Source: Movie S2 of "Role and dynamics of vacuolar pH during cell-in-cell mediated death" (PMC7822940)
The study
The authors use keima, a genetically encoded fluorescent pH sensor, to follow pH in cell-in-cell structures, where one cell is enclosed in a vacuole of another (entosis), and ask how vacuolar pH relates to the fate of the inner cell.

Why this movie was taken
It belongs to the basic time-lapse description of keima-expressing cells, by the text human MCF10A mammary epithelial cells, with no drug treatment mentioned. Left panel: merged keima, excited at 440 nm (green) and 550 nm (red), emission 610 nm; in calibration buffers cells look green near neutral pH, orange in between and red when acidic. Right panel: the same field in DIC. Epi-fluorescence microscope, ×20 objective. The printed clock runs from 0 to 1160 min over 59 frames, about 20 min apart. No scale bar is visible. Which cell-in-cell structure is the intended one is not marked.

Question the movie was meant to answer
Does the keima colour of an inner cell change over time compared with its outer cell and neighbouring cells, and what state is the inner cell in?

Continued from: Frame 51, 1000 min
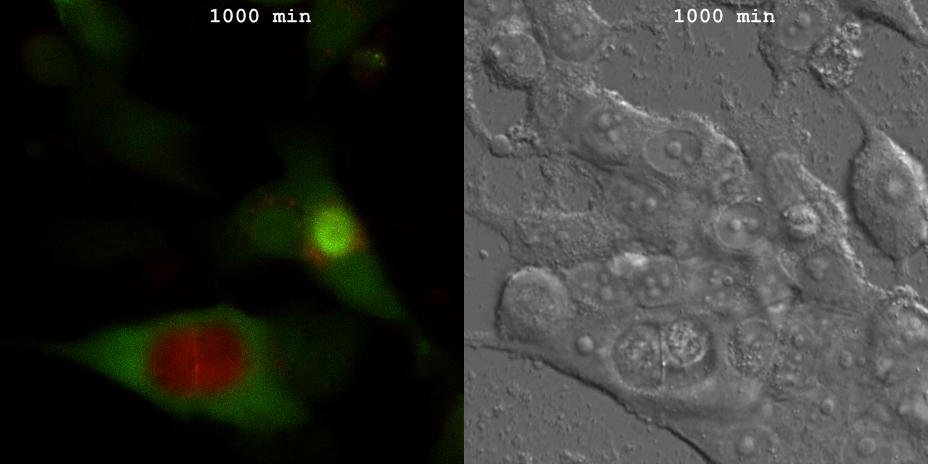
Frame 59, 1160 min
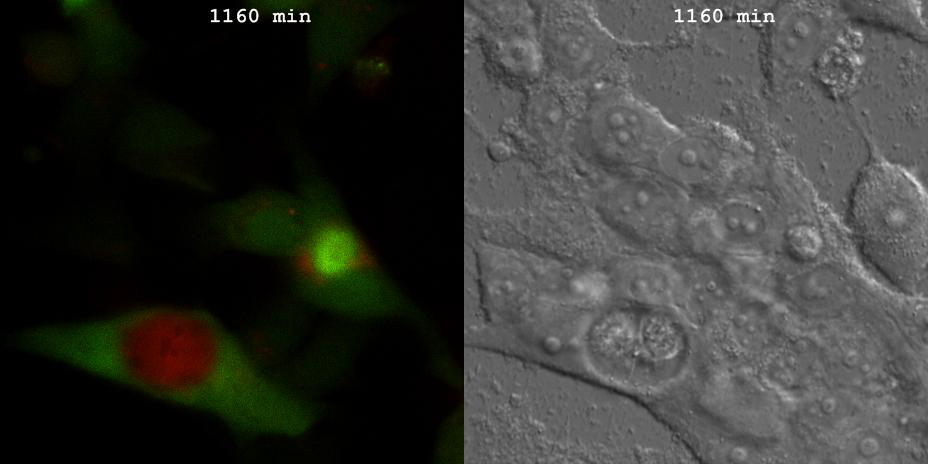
The two acidic compartments in the brightest host remain partitioned to the end. The neutral line between the bodies tilts from 1040 min, breaks up by 1100 min and is essentially gone from keima by 1140 min. In DIC, however, the same line with its refractile dot still runs between the bodies and across the fluid to the boundary at 1160 min. The partition has therefore probably rotated, thinned or lost its cytosol; two vacuoles fusing is not supported. The compartment stays acidic, slightly more so than before, in neutral cytosol, so no leak is visible. Its granular bodies and small keima-poor spots suggest unfinished digestion after more than nine hours of strong acidity.

The condensed corpse ends as a sphere of unchanged size, near-neutral despite its acidic border, and far less refractile than at its acidic peak. Its strong acidification was transient and did not lead to visible fragmentation.

The rounded keima-free cell furrows around 1060–1080 min and respreads by 1140 min, probably after dividing, though I cannot follow both daughters. An intensely neutral cell shows at the field edge again from 1020 min to at least 1120 min, so its earlier exit was not final if it is the same cell.

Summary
In entosis, a host encloses a living neighbour in a vacuole; in other work, LC3 lipidation and lysosome fusion then acidify it and digest the inner cell (PMC9102690). Here two structures diverge inside hosts whose cytosol stays near neutral. In one, an inner cell condenses into a refractile sphere at 159–179 min while still neutral. Acidic granules, probably host lysosomes, border it. Its keima shifts at 260–300 min, partly relaxes, then acidifies abruptly at 360–380 min and stays strongly acidic to 440 min as the sphere shrinks. It rebounds to an intermediate ratio by 460 min, reaches near its host's ratio by 760 min, re-widens and loses refractility, and drifts only slightly back toward acid afterwards.

In the brightest host, a low-expressing inner cell shows a metaphase-like plate at 139 min and divides by 199–220 min inside its vacuole. Both daughters lean acidic from about 340 min, acidify most steeply at 500–580 min and turn granular by 580 min. They stay strongly acidic to 1160 min, with a partition between them still visible in DIC. A third, bean-shaped body is faintly acidic from the start and is lost at 540 min, when its host apparently contracts.

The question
The movie answers the pH part clearly and the cell-state part only partly. The condensed cell starts neutral, is far more acidic than its host and neighbours at 380–440 min, and is near neutral by 760–1160 min. The daughters become strongly acidic by 540 min and stay so. Before acidifying, the second inner cell was alive, since it divided. The condensed cell is probably dead, since it shrinks and never respreads or divides, but no death marker or membrane-integrity probe confirms this. The granular daughters (580–1160 min) are probably dead and being digested. No entry event is seen.

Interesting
First, the condensed cell loses its acidity while acidic granules still border it (460–1160 min), and it swells again as it does so. The vacuole may leak, its pumping may fail, or the corpse may be sealed from surrounding acid. I am confident of the ratio change, less of its cause. Lysosome and galectin-3 markers, bafilomycin and in-place pH calibration would help separate these.

Second, this cell condenses about 80 minutes before its first acid shift and 200 minutes before the main one. Collapse may therefore start independently of bulk acidification, for example through apoptosis, which is one reported fate of inner cells (PMC5505699), although a thin acidic rim could act earlier. The daughters instead show no such collapse before they acidify, so the two structures may die by different routes. Confidence is moderate, from one structure of each kind. Caspase and membrane-integrity reporters, with and without bafilomycin, would test it.

Third, an enclosed cell divides, yet both daughters then acidify together. Such divisions are rare, reported for 0.8% of inner MCF10A cells (PMC9102690), and here division did not save the cell. Confidence in the division is high, and in the daughters being the later acidic bodies moderate to high, because they overlap for about two hours. Whether the lasting partition is host cytosol between two vacuoles or the daughters' own membranes needs confocal stacks with a LAMP1 or membrane marker.

